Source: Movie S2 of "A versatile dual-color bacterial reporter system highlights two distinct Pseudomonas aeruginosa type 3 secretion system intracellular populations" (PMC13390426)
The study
The authors build a plasmid, pCG-VmS, that carries constitutive green sfGFP and a red protein, mScarlet-I, driven by a promoter of choice. They use it to follow expression of the type III secretion system (T3SS) in Pseudomonas aeruginosa during infection.

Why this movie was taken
To compare the new reporter with an older one in live human corneal epithelial cells (hTCEpi) infected with wild-type PAO1f. Left panel: bacteria with pJNE05, where the promoter of the T3SS toxin gene exoS drives GFP, so green reports promoter activity and there is no constitutive label. Right panel: bacteria with pCG-PexoS-mS, where green is constitutive sfGFP and magenta is mScarlet-I from the exoS promoter. Grey is the transmitted-light image. In the methods, bacteria are added at a multiplicity of 10, antibiotic against extracellular bacteria (amikacin, in some experiments also polymyxin B) is added at 3 h, and imaging starts at 3.5 h post-infection, every 5 or 10 min. No clock or scale bar is printed in the frames shown; the exact interval and antibiotic for this movie are unsure.

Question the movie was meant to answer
When and in which bacteria does each reporter signal appear during infection, and how do the two reporters compare?

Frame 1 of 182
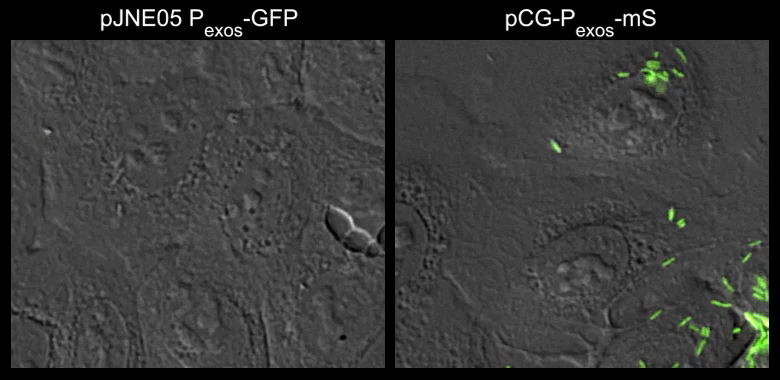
Human corneal epithelial cells are hosting *Pseudomonas aeruginosa* PAO1f, which can invade them and deploy a type III secretion system (T3SS), a needle that injects toxins into host cytoplasm. From other work, host contact or low calcium opens the needle and lets the bacterium export the regulator ExsE; this frees the activator ExsA, which turns on T3SS genes and *exoS*. ExoS disables host GTPases and other proteins, helping bacteria escape vacuoles, survive inside and form membrane blebs. The experiment asks when individual bacteria switch on the *exoS* promoter, and whether a constitutive label reveals those that do not.

At the start, the host cells look largely intact, spread flat with clear nuclei, nucleoli and perinuclear granules. With pCG-PexoS-mS, constitutive sfGFP shows single rods and clusters, one beside a nucleus and a dense group at a neighbouring cell's edge, yet no mScarlet-I is evident. The promoter is therefore probably off or only recently on, since mScarlet-I must accumulate and mature before it shows. With pJNE05 no GFP is visible, so silent bacteria cannot be told from absent ones. Some labelled rods may be extracellular, even antibiotic-killed, because sfGFP can outlast viability and this view does not resolve inside from on top.

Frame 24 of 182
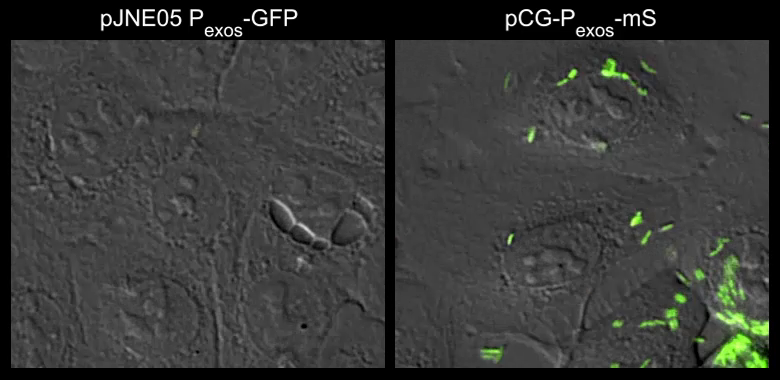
Almost all bacteria are still silent for *exoS*, but one with pJNE05 may be starting to switch on. A faint GFP-tinged body appears near a cell junction around frame 21 and brightens slightly; it is too dim to be certain. With pCG-PexoS-mS, the rods keep their constitutive sfGFP and none gains a convincing mScarlet-I signal. A few paler rods with a faint tint at a cell border are too weak to call.

Only nine image intervals have passed (many frames repeat), so roughly 45–90 min at the stated spacing. Isolated rods, such as the one beside the upper nucleus, turn and shift without multiplying. In the wedge-shaped cell beside the crowded host, several slender sfGFP rods become short, broad bodies, as if daughters lie side by side in a compartment, though rods tipping on end would look similar. The perinuclear group loosens into an arc along the nucleus, probably carried by host movement. The dense group looks larger, perhaps through growth, but drift also brings more of it into view. Host cells stay flat without clear blebbing, consistent with little ExoS activity so far.

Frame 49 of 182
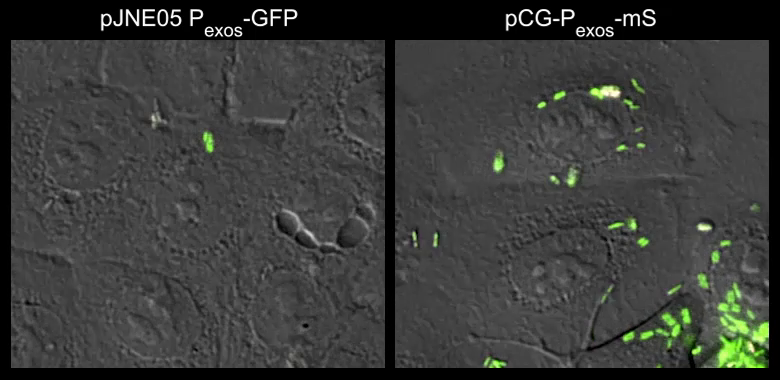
A few bacteria are now switching on *exoS* while most remain silent, so T3SS induction is patchy and staggered. With pJNE05, the faint body near the cell junction brightens steadily in GFP and ends as a two-lobed spot, perhaps a dividing rod or a pair. Only gradual product accumulation fits that smooth rise.

With pCG-PexoS-mS, the tight cluster capping the upper nucleus turns pale from about frame 44, as mScarlet-I probably adds to its sfGFP. A rod near a cell border looks similar in the latest frame, and one rod inside the crowded neighbour's dense group is persistently pale from about frame 36. Their neighbours stay sfGFP-only, which pJNE05 could not reveal. Why these few respond is unclear; contact with host cytoplasm or vacuole membrane is possible.

In the wedge-shaped cell next to the crowded host, one tracked sfGFP-only body roughly doubles in area without turning pale, so silent bacteria are probably growing in place, although tipping or brightening could contribute. The hosts remain flat and unblebbed.

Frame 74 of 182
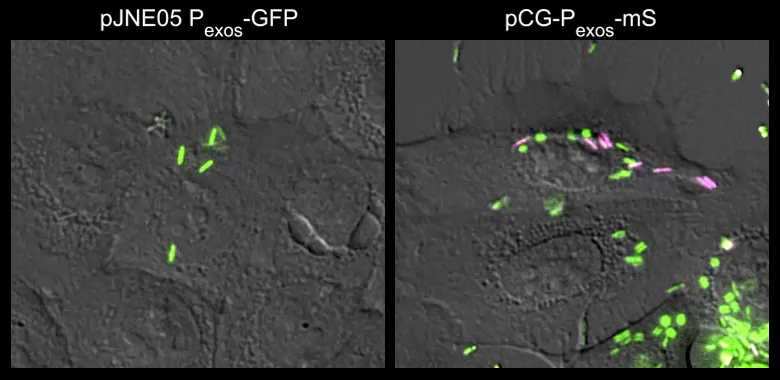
Most bacteria that turned on *exoS* are now spreading through their hosts and apparently multiplying, while silent neighbours mostly stay put. With pCG-PexoS-mS, the pale cap on the upper nucleus becomes dominated by mScarlet-I and loosens, so induction came before dispersal. Other mScarlet-I-positive rods appear along the nucleus and out in the tapering cytoplasm. Fainter sfGFP in them may reflect dilution by growth or competition for expression capacity. The sfGFP-only bacteria remain in compact clumps, and those in the wedge-shaped cell swell into round bodies. In other work, T3SS-on bacteria escape to the cytosol while T3SS-off bacteria persist in vacuoles, sometimes in the same cell (PMC9765609); this fits, though no vacuole membrane is resolved. One mScarlet-I-positive body at the crowded host's edge is an exception: it stays where it appeared.

With pJNE05, the two-lobed body rounds into a tight cluster, then abruptly scatters as about four bright and two or three dim rods, one travelling well away. This suggests release from a compartment and uneven promoter activity among relatives.

The upper host also narrows as its outer edge becomes sharply defined, perhaps an early cytoskeletal effect of ExoS, though neighbour movement could contribute.

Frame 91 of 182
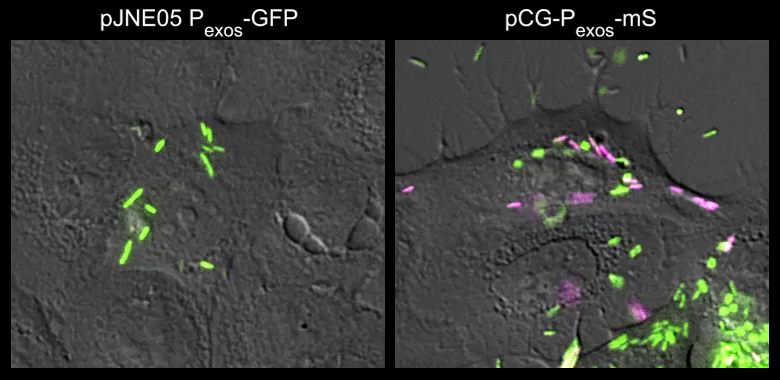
The *exoS*-on bacteria are multiplying and ranging through their hosts, and some silent ones now break out of compact bodies. With pJNE05, about seven GFP-positive rods become about ten, with elongated forms and pairs among them, and scatter around a nucleus. Three that began dim brighten over several images to nearly match their bright neighbours, so they are probably late inducers catching up. With pCG-PexoS-mS, mScarlet-I-dominated rods extend to both ends of the upper host and lie in a row along its tapering arm. Blurred mScarlet-I patches over and beside the lower nucleus appear too abruptly for in-place maturation; those bacteria probably moved in from another focal plane.

Most sfGFP-only clumps around the nuclei hold position, but in the wedge-shaped cell four compact round bodies give way within one or two images to many separate rods without evident mScarlet-I. They may have left compartments or tipped from end-on to flat, so being silent does not always mean being static.

The upper host's edge turns concave with fine strands beyond it, resembling retraction fibres. ExoS action on Rho GTPases could cause this, though ordinary cell movement remains possible.

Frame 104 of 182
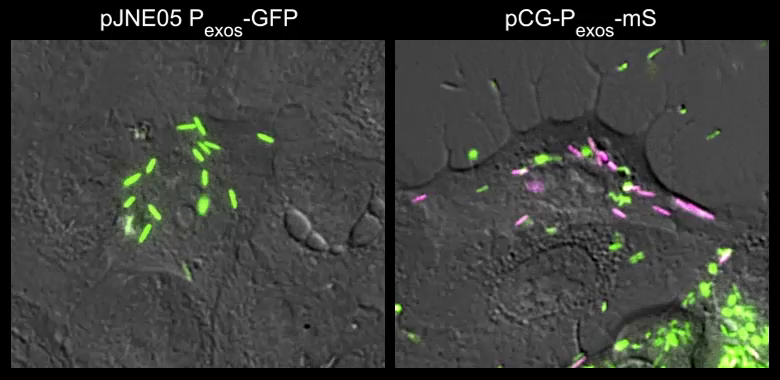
The *exoS*-on bacteria keep dividing and dispersing. With pJNE05, elongated rods split: one constricted rod in the group beyond the nucleus resolves into two separate short rods, taking the GFP-positive total from about eleven to about fourteen. Daughters stay bright, so they probably continue expressing *exoS* rather than merely inheriting diluted GFP. Some rods appear or vanish between frames, which points to movement; one faint rod near a surface fold brightens more gradually, perhaps a late inducer or one coming into focus.

With pCG-PexoS-mS, mScarlet-I-positive rods become more numerous along the upper host's tapering arm, while compact sfGFP-only bodies around its nucleus begin to break into lobes or separate rods, still without mScarlet-I. The blurred mScarlet-I patches by the lower nucleus disappear quickly, supporting passage between focal planes. Rods over the apparently cell-free area shift about but show only sfGFP, as expected if induction needs the host interior.

The upper host's edge deepens into arcs between anchored strands, favouring retraction, for which ExoS is a plausible cause. The wedge-shaped cell's edge bulges toward the lower host instead. The pJNE05 host shows only a modest inward curve along its lower edge.

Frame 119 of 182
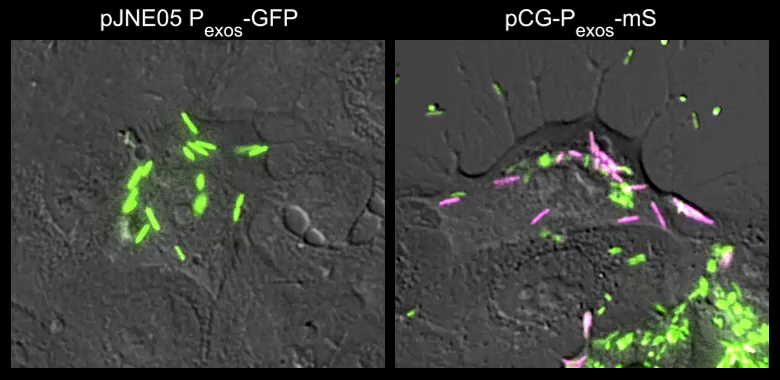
The *exoS*-on bacteria keep growing, while silent ones emerge from compact bodies in the same host. With pCG-PexoS-mS, sfGFP-only round bodies on the upper nuclear arc give way within an image or two to thin separate rods that show no mScarlet-I, so release from a compartment, if that is what this is, does not bring immediate *exoS* signal. mScarlet-I-positive rods lengthen and crowd at the host's peak, while those in the tapering arm pivot. The sfGFP-only clump beside them enlarges, also without mScarlet-I. A lone sfGFP rod near the lower nucleus is replaced by two short bodies, through division or an arrival. Such different states so close together suggest that local compartment or individual history, rather than the host as a whole, sets induction.

An mScarlet-I-positive rod extends along a thin process from a cluster already induced at the junction below, so it moved in already on.

With pJNE05, the GFP-positive rods lengthen and pack into a chain beside the nucleus, with little net gain in number. A small round bleb appears at that host's upper corner, consistent with ExoS-driven blebbing but not proof of it. The faint rod near the fold is now clearer, through induction or focus.

The upper host stays retracted.

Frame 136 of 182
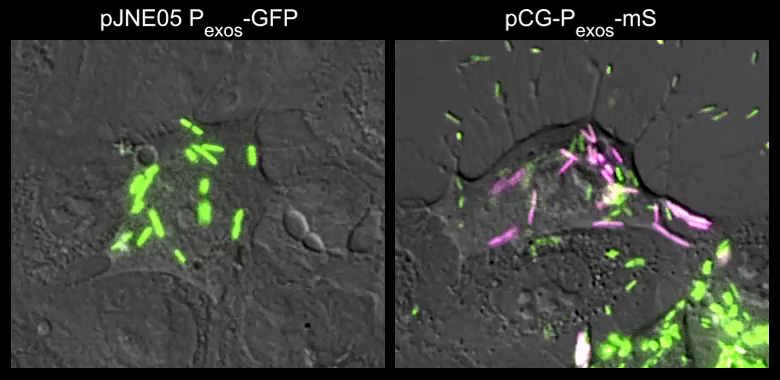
The *exoS*-on bacteria keep elongating and dividing while their host loses spread area. With pJNE05, the GFP-positive rod at the group's far end constricts into two, and most others barely move. The body by the lower fold becomes a clearer GFP-positive rod, that host's edges sharpen and narrow, and the bleb at its upper corner enlarges into a clear sphere without visible bacteria inside. With pCG-PexoS-mS, a long mScarlet-I-positive rod settles along the tapering arm and the bundle there thickens.

The sfGFP-only clump near the upper nucleus develops a broader pale centre and loosens, perhaps because members begin inducing, although overlap with mScarlet-I-positive rods would look similar. Late on, the upper host's other end draws inward, its mScarlet-I-positive rods moving with it and some blurring. Retraction and thickening, plausibly through ExoS action on the cytoskeleton, would explain this.

The crowded neighbouring host remains overwhelmingly sfGFP-only. The two short bodies near the lower nucleus become one again, weakening my division reading.

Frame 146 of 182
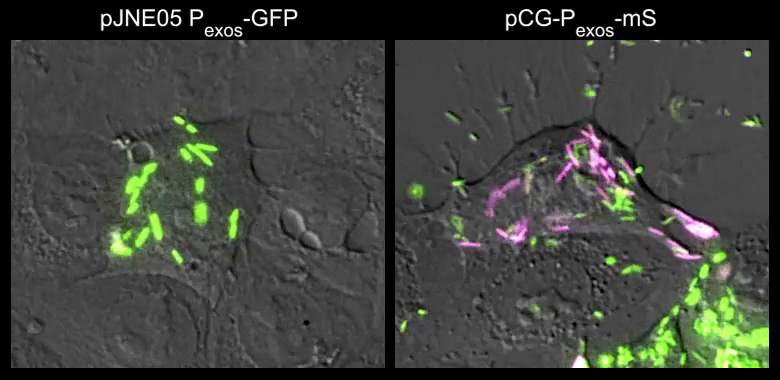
The *exoS*-on bacteria keep rearranging inside a host that retains its retracted outline. With pCG-PexoS-mS, mScarlet-I-positive rods shift along the upper host's lower margin and gather at its far end, one reaching farther out. The long rod lining the tapering arm gives way to several shorter ones, through division or sliding apart, while the bundle beside it thickens at its tip.

The sfGFP-only clump loses most of its pale centre within a few frames and again shows separate silent rods. mScarlet-I matures irreversibly and is stable, so overlap with passing induced rods now explains that paleness better than the new induction I suggested. An sfGFP-only rod settles against the host's outer edge without gaining mScarlet-I, so touching the surface has not visibly induced it yet.

With pJNE05, most GFP-positive rods hold still and growth appears slower, while the bleb at the host's upper corner continues to enlarge. The body by the lower fold becomes broader and brighter, while one rod near the neighbouring cell vanishes abruptly, probably by leaving the focal plane; lysis is possible.

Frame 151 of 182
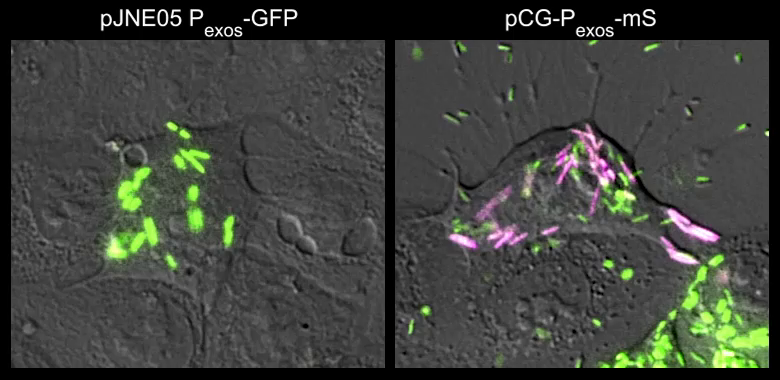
The induced bacteria are rearranging more than multiplying, while their host continues to retract. With pCG-PexoS-mS, the host's far edge draws into a sharper concave arc ending in a pointed corner, as expected if the cell contracts around remaining adhesions; ExoS could weaken the cytoskeleton there, but that is inferred. The mScarlet-I-positive bundle in the tapering arm separates into parallel rods, and the crowded rods at the far end become distinct. Sliding or reorientation explains this as well as division.

The compact sfGFP-only body that had settled against the host's outer edge is now a thin, dimmer rod standing out from nearly the same spot, so it probably tipped over. It still shows no mScarlet-I, so that contact has produced no detectable induction. The crowded neighbour also stays overwhelmingly sfGFP-only, and the one mScarlet-I-positive body at its edge is blurred and faint.

With pJNE05, the lowest rod of the chain beside the nucleus folds sideways while the GFP-positive total barely changes, probably reflecting crowding or loss of end-to-end attachment. Only two image intervals separate this view from the last, roughly 10–20 min, which favours movement over growth.

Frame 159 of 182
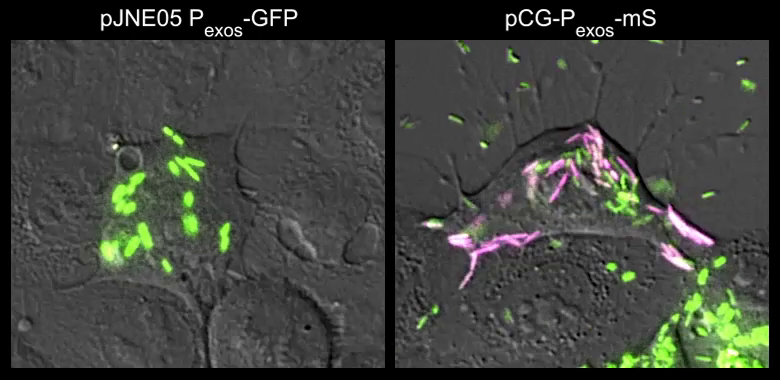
The *exoS*-on bacteria are lining up and pushing outward along their host's margins. With pCG-PexoS-mS, a short mScarlet-I-positive rod on the upper host's lower edge roughly doubles in apparent length within a few frames, and others then join it in a nearly continuous row. That is too fast for growth alone, so rods probably slid end to end, perhaps guided by the thin, retracting edge. At the far end, induced rods form a branch reaching over the lower host's territory. They could be following a narrow process or passing over or into the neighbour; this view cannot tell which. The sfGFP-only clump and the two bodies right of the lower nucleus remain silent and nearly still.

With pJNE05, the GFP-positive rods hardly move or increase. An adjacent host below abruptly gains a sharp, rounded outline, consistent with contraction or rounding, although it contains no visible GFP-positive rods. Silent bacteria would be hidden there, and toxin injection from outside, mitosis or unrelated stress are all possible, so ExoS cannot be assigned as the cause.

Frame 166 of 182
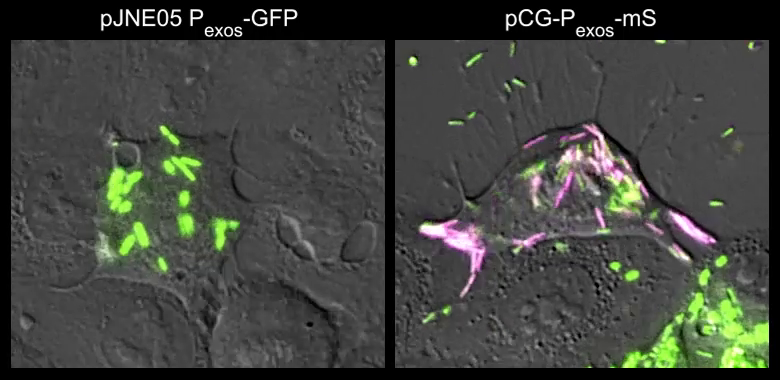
The *exoS*-on bacteria are redistributing within their retracted host faster than they could grow. With pCG-PexoS-mS, the row along the host's lower margin breaks up, leaving a few crossed rods, as mScarlet-I-positive rods pack into the pointed far corner. A blurred mScarlet-I body drifts toward that corner and is then lost, so some of the crowding is probably recruitment. Other induced rods appear along the upper edge and below the sfGFP-only clump, too abruptly for new expression. Twitching or host contraction could drive this. The pair near the lower nucleus and most of the crowded neighbour stay silent.

With pJNE05, a constricted GFP-positive rod abruptly bends at an angle, probably as daughters pivot apart during division. The GFP-positive body by the lower fold disappears from its granular patch while a rod joins the group above, suggesting it moved, though focus loss is possible. The adjacent host's sharp, rounded outline softens again, weakening my contraction reading; a shift in focus or height may explain it.

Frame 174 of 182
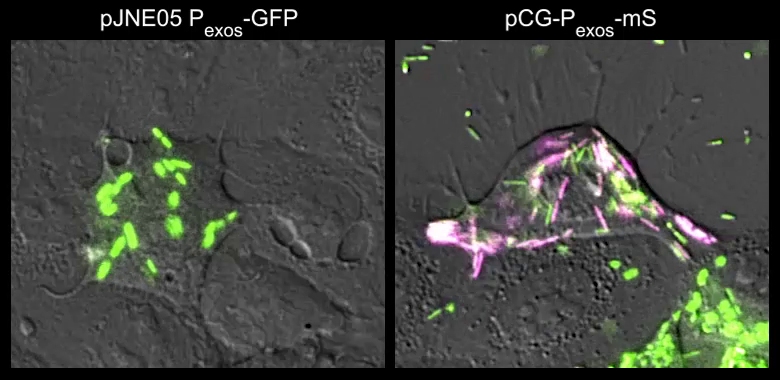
The induced bacteria are still dividing, with the promoter evidently active. With pJNE05, the long rod in the upper trio separates into two, and the angled rod near the neighbouring cell straightens and releases a short bright rod at its tip, supporting the division I inferred from its bend. Another rod leaves the chain beside the nucleus as one joins the lowest pair, so that gain is probably relocation. The adjacent host regains a rounded outline and its edge presses toward the infected cell; with no visible GFP-positive rods inside, spreading or a height change is as likely as toxin action.

With pCG-PexoS-mS, the mScarlet-I-positive row along the lower margin re-forms and the branch over the neighbour shortens as the far corner pulls inward. Separate sfGFP-only rods still lie among induced ones in the upper host. They may have left the clump or come into focus; either way, as when the compact bodies on the nuclear arc opened, silent bacteria there are not all clumped, and those near induced rods need not switch on.

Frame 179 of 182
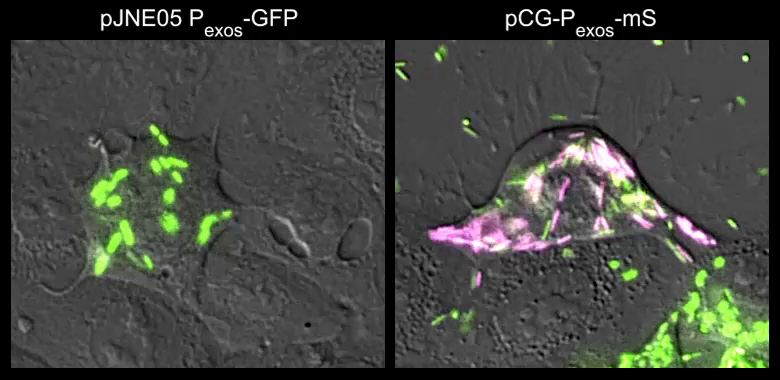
The induced bacteria are being repacked inside a host that is still changing shape, again too fast for growth to explain. With pCG-PexoS-mS, the dense mScarlet-I-positive knot in the far corner opens into a wedge, and the crowd then extends inward along the lower margin; bacterial motility and host contraction could both contribute. The branch over the neighbour first thins to single file, then loses its link, leaving one short mScarlet-I-positive body apart from the host. It may have been left behind on a retraction fibre or in the neighbour. The sfGFP beside it could be a silent companion, or the same rod moving between channel exposures. The host's peak rounds into a dome, consistent with lost anchorage. The crowded neighbour stays silent apart from a persistently pale rod or two.

With pJNE05, the GFP-positive rods mostly hold position. The bleb at that host's upper corner, which had been enlarging, loses its smooth rim and crumples, but no host lysis is evident. The adjacent host's outline softens yet again, favouring reversible height or focus changes over progressive toxin damage.

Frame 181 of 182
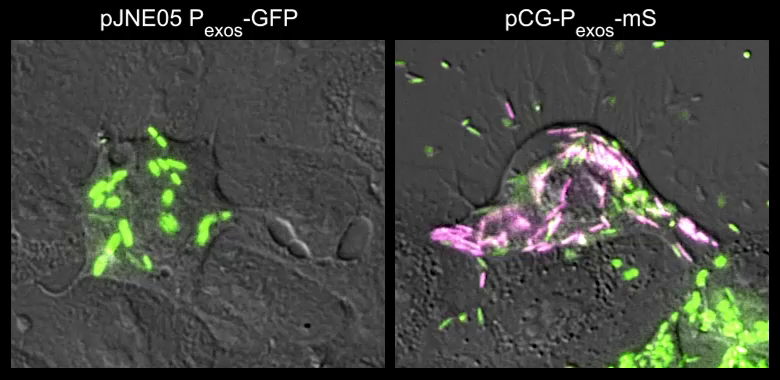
The *exoS*-on bacteria are still moving within their host, and one now lies outside its outline, so induced bacteria may be leaving it. With pCG-PexoS-mS, an mScarlet-I-positive rod abruptly appears beyond the dome among the retraction fibres. It must have been induced already; it could have escaped, been stranded on a fibre or come into focus. My frame 104 observation that rods out there show only sfGFP no longer holds.

Inside, the far-corner knot separates into parallel rods and a long induced rod lies under the dome's margin, through sliding or a focus change. By the detached mScarlet-I body, an sfGFP-only rod now lies clearly apart, favouring a silent companion over one rod moving between exposures. The nearby pair remains silent, as does nearly all of the crowded neighbour.

With pJNE05, GFP-positive rods barely change and the crumpled bleb shrinks to a smaller dark remnant, without evident host lysis. Only pCG-PexoS-mS shows that many bacteria remain uninduced this late.

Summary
*P. aeruginosa* switches on *exoS* when its T3SS regulator ExsA is released, and here only some bacteria in each visibly infected corneal cell field did so. The movie holds 73 distinct images, about 6 h at 5-min or 12 h at 10-min spacing, presumably from 3.5 h post-infection. At frame 1, pCG-PexoS-mS bacteria showed only sfGFP and pJNE05 showed nothing. One pJNE05 body became faintly GFP-positive at frame 21 and bright by frame 49; a pCG-PexoS-mS cluster turned pale with mScarlet-I from about frame 44. By frames 74–91, induced bacteria of both strains had multiplied and spread through their hosts, and dim pJNE05 rods caught up with bright siblings. pJNE05 divisions continued (frames 104, 136, 174), but growth slowed after about frame 120; later changes with pCG-PexoS-mS were mostly too fast for growth. Silent sfGFP-only bodies opened into separate rods without mScarlet-I, first in a wedge-shaped cell (frames 81–86), then in the upper host (frames 96–111). That host retracted from about frame 60, leaving fibres by frame 91 and a compact dome by frame 181. The pJNE05 host grew a round bleb from about frame 109 that crumpled by frame 179. ExoS could cause both, but no clear host lysis occurred.

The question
The movie answers this partly. Both reporters came on late, in a minority of bacteria, between about frames 21 and 46, and stayed on in dividing or spreading bacteria (frames 91–181). pCG-PexoS-mS alone showed that bacteria were present before induction (frame 1) and that many remained silent to the end, even beside induced ones (frames 136, 166, 181). pJNE05 showed only responders, so its silent bacteria cannot be counted. Its earlier first signal does not rank the reporters: each construct has one field, different bacterial loads, and fluorophores that mature differently. Inside versus outside location, viability of silent rods and exact hours are also not established.

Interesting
First, silent bacteria probably grew and left compact bodies without inducing. One tracked body in the wedge-shaped cell enlarged about fourfold (frames 11–61), and its round neighbours later opened into many rods (frames 81–86). In other work, T3SS-off bacteria persist in vacuoles (PMC9765609); leaving a vacuole while silent would be unexpected, unless induced neighbours help or the rods merely tipped flat. I am fairly sure of silence, moderately of growth, less of escape. Vacuole-membrane markers and z-stacks would test this.

Second, mScarlet-I-dominated rods often showed weak sfGFP (frames 91, 136). Dilution, competition for expression capacity or display scaling could explain it, so the constitutive label may not be constant. Confidence is moderate; per-cell quantification with the promoter forced on, off or absent would test it.

Third, the host rich in induced bacteria retracted while its crowded neighbour, almost all silent but with one or two induced bodies (frames 61–151), did not clearly do so. T3SS state may matter more than bacterial number. Confidence is low, from one host pair and with the pJNE05 host narrowing only modestly. Comparing *exoS* and T3SS mutants across many hosts, with actin and adhesion markers, would test it.

